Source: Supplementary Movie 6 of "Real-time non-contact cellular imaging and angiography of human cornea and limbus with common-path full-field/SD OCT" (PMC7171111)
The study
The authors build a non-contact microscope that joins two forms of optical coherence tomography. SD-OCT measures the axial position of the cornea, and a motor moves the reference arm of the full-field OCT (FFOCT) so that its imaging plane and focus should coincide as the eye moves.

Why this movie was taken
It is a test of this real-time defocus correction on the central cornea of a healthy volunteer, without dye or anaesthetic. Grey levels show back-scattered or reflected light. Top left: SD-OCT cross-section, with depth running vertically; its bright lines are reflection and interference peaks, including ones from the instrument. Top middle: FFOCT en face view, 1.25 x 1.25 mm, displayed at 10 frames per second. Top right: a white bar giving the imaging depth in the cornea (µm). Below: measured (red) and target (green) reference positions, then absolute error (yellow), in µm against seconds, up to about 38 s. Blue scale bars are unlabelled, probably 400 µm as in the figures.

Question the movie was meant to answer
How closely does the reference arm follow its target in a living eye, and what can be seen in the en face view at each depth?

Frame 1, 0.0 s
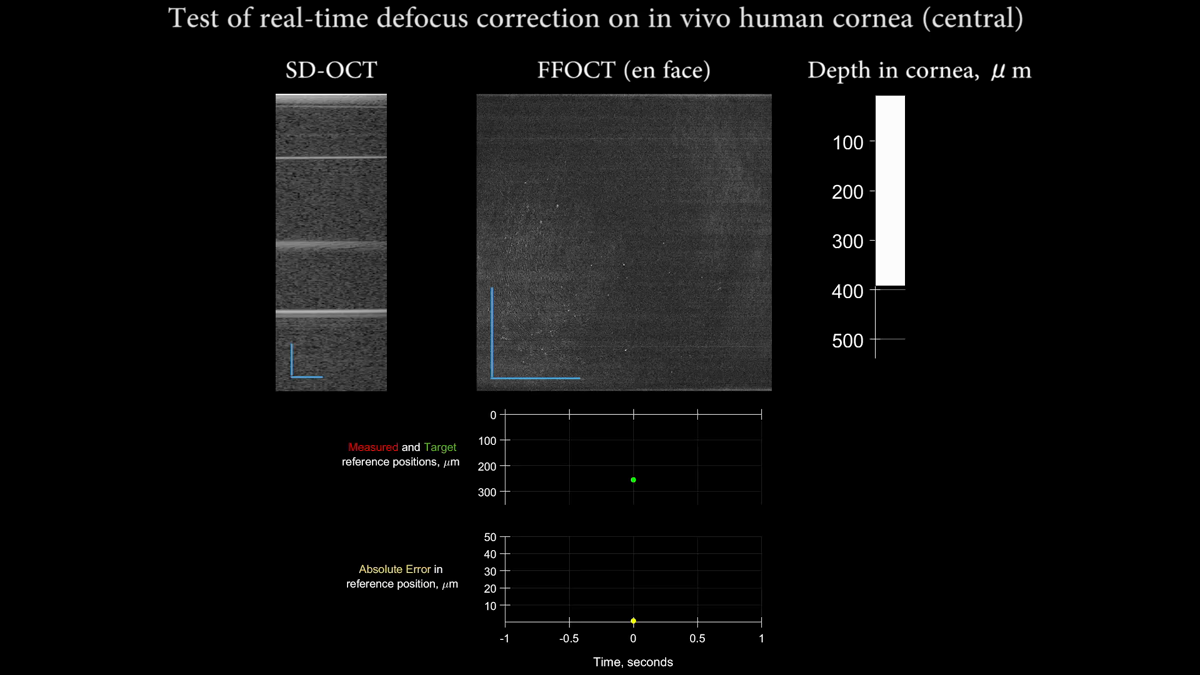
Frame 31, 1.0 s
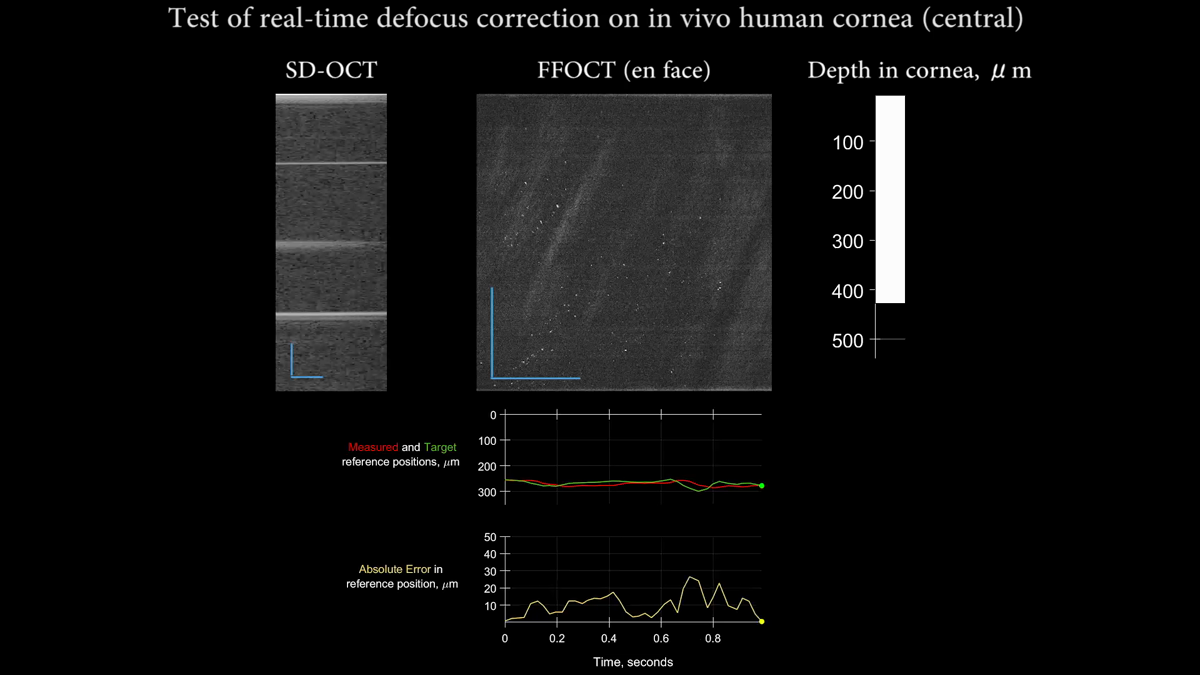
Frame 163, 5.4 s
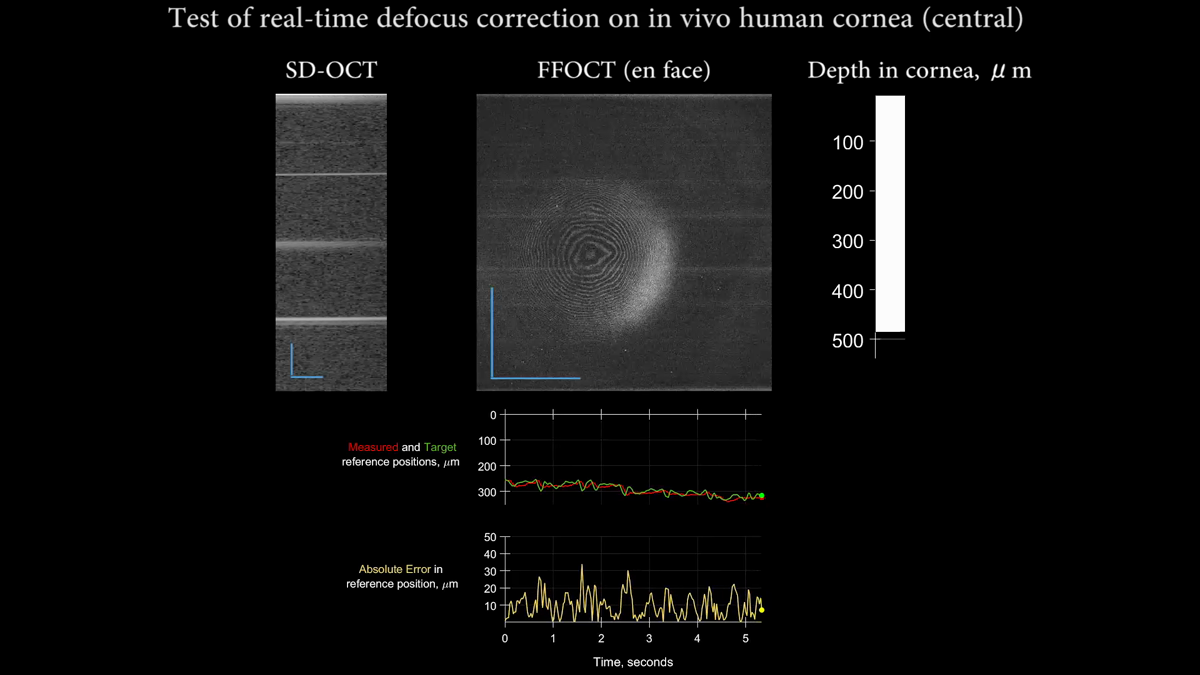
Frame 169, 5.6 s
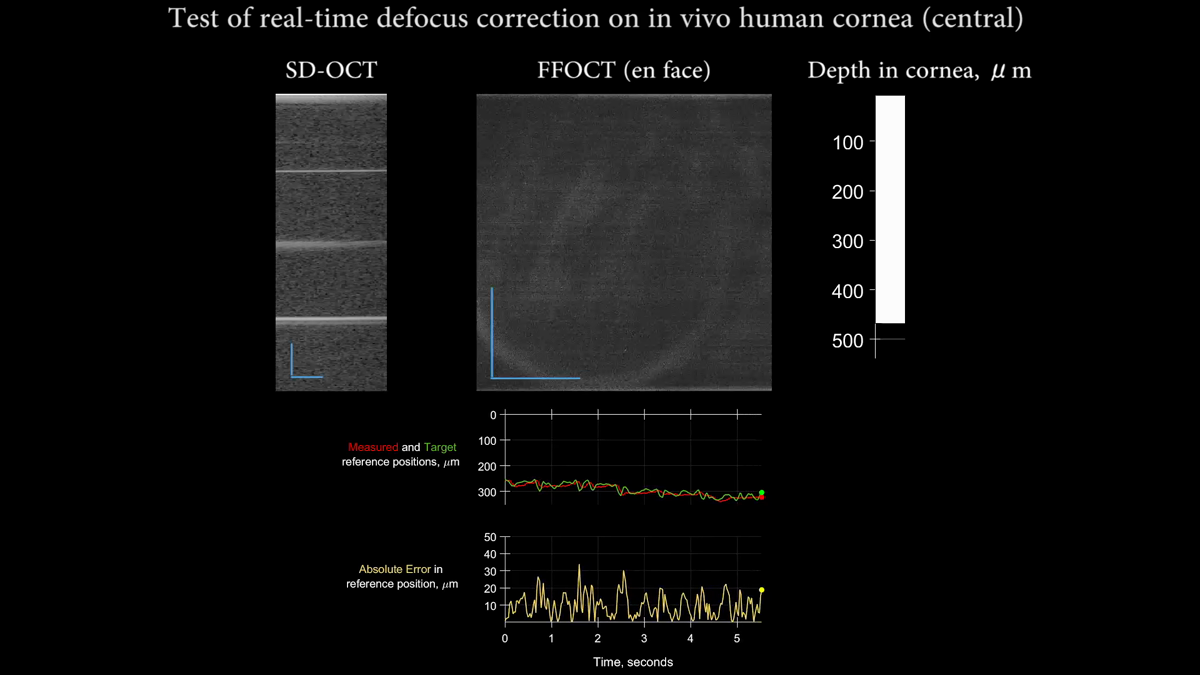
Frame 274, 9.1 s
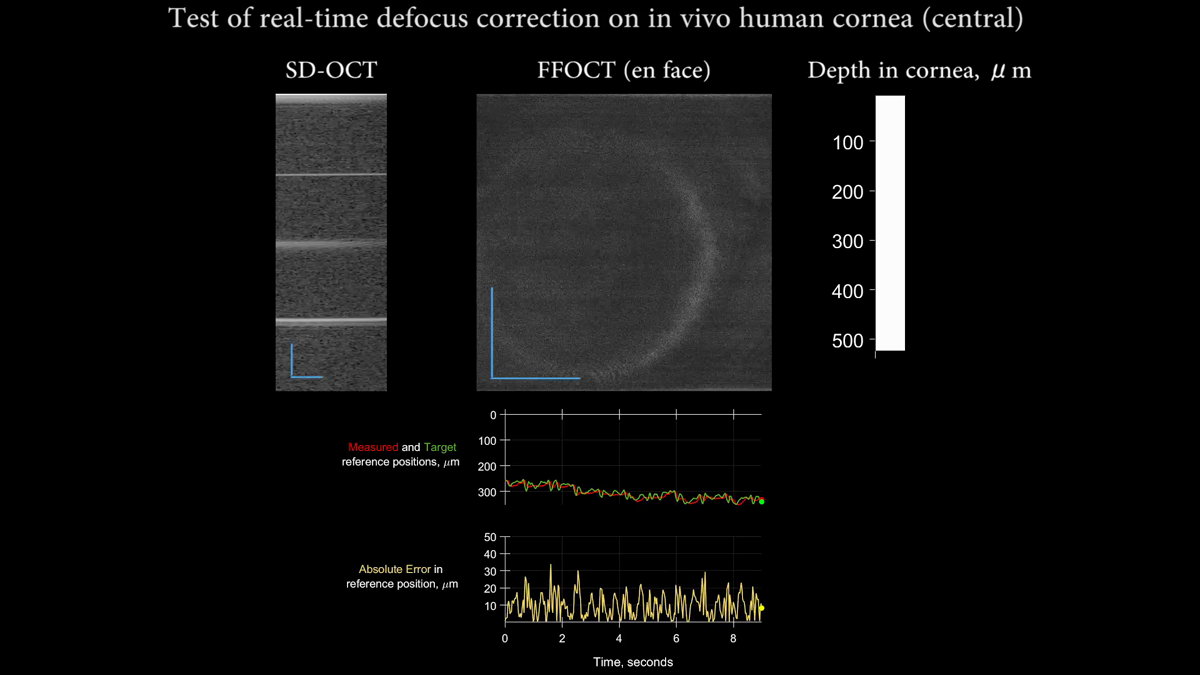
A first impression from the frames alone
The unassigned SD-OCT lines behave like corneal surface, FFOCT reference mirror and their mutual beat, giving a depth ruler inside the movie. Seen: the upper thin line's distance from the panel top shrinks with labelled depth. On the reduced sheets it is roughly 26 px at 390 µm (0.0 s), 32 px at 528 µm (8.8 s), 19 px at 293 µm (25.8 s) and 10 px at 147 µm (30.8 s), and it reaches the top near 36.4 s. From about 25 s a second thin line moves down toward the thick lower line, which moves up. Their separation (about 20 px at 25.4 s, about 11 px at 30.8 s) nearly equals the upper line's distance from the top, and they merge at the end. Inference: the two lower lines are the corneal surface and the FFOCT reference mirror measured against the SD-OCT reference, and the upper line is their direct beat. Established optics: for n near 1.376, focusing at depth z needs a surface shift of z/n and a mirror shift of (n²-1)z/n, or 0.65z, which sum to nz. That matches the 0.65 label-to-target ratio and the convergence of the lines. The notes declined to assign these lines and found no check on the label; this could be one.

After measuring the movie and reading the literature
Moving scan lines follow cornea, mirror and beat
The drifting lines in the side-view scan are the front of the cornea, a moving mirror in the microscope and the interference between the two, as the authors already explain; a faint extra line they do not mention may come from the back of the cornea.

To image a living cornea, this microscope must know where the eye surface is and move a mirror to keep its imaging plane in focus. The first reader proposed that three moving lines in the side-view scan are the corneal surface, that mirror, and the interference between them, and that they could check the movie's depth label.

The lines behave as proposed. In 196 of 196 frames where all three could be measured after frame 700, the upper line's distance from zero equals the separation of the lower two, slope 1.0000, scatter 0.15 pixel or about 1.3 um. Two blink frames also agree. Earlier frames could not be tested directly because the corneal line lies under a fixed band. The same relation holds in four of four other movies, including a control with the mirror held still.

None of this is new. The paper names the common-path peak, blocks each arm in turn and derives surface position, depth and target from the lines. I could not block an arm myself; that evidence is the authors'.

The outside check on the label fails. The label is calculated from the upper and thick lines, and the 0.65 ratio is built in. Some results fit less neatly: the label scatters by 12-14 um around the upper line and reads about 27 um shallower. Timing explains part of the scatter; the offset is unexplained.

One small addition is probable but lacks its decisive test. A very faint line moves opposite to the upper line, as interference between the mirror and the back of the cornea would. When searched for without reference to the upper line's limit, 61 of 83, 98 of 136 and 118 of 131 detections in Movies 6, 7 and 8 fall where expected, against about 5% by chance, though it is undetected in about half of the eligible frames in Movies 6 and 8. It implies thicknesses of about 501, 499 and 610 um. Movie 8 is non-central, titled peripheral but matching the trace labelled limbal in Fig. 6c; thicker outer cornea is established anatomy. Endothelial rings should appear at row 169.8 in Movie 6: they average 168.9, SD 3.1, and reach 169.9, SD 1.9 only if four early groups are left out. In Movie 7 they scatter from 154 to 174 around 167, against 169.4 predicted. Movie 8 never reaches the predicted row and shows no ring, as expected. The two computers' timing may explain the scatter, but this was not shown.

Verdict: right observation, right assignment, already published; the ruler is circular.

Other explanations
1. U is a conventional reflection of one moving object. Against: residual SD 1.2-1.3 px for L or A alone against 0.15 px for L - A; the paper still sees U with the SD-OCT reference arm blocked. About 1%.
2. L is the cornea and A the mirror. Against: L is static in Movie 4 OFF, tracks plotted arm position and remains when the sample arm is blocked. Under 1%.
3. The identity is a tracking or display artefact. Against: A was found without using U, and the identity holds in six panels of five movies including the mirror-fixed control. Under 1%.
4. Agreement with the label is an independent depth ruler. Rejected: the label is computed from U and L.
5. D is an instrument ghost or alias, not the back of the cornea. Against: the offset is not fixed: 76.2, 75.7 and 92.7 px in Movies 6, 7, 8. For: no blocking test; Movie 8 may be another subject or alignment; ring positions scatter by 3-5 px; D is missing from about half of the eligible frames. About 25% for this and all other alternatives.

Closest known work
PMC7171111 (source, opened): same assignment, blocking test, formulas and depth readout. Left as new: only the frame-by-frame check of the identity and the probable posterior-surface line.
PMC13452403 (passages opened): SD-OCT optical path combined with confocal distance for corneal thickness and indices. Same principle of pairing focus with optical path; no FFOCT mirror beat or live tracking in passages read.
PMC3461297 and PMC3741910: search abstracts only, not opened; OCT corneal thickness is routine, but by ordinary OCT and not by a mirror-cornea beat.

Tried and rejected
First tracking script crashed and was rerun (a check ended in a late printing error after all fits); a check was an empty placeholder. U from L or A alone: rejected. Timing lag: part of the label residual only. Red marker often hidden by green, so 104 clear frames were used for the arm. D was first tracked in a window whose limit used U (83 of 83); repeated without that limit, the hit rate fell to 61 of 83. Five searches found nothing closer than the source; one on pachymetry gave ordinary OCT work. A line parallel to L and one near A - 46 px may be beats with static reflectors; not pursued.

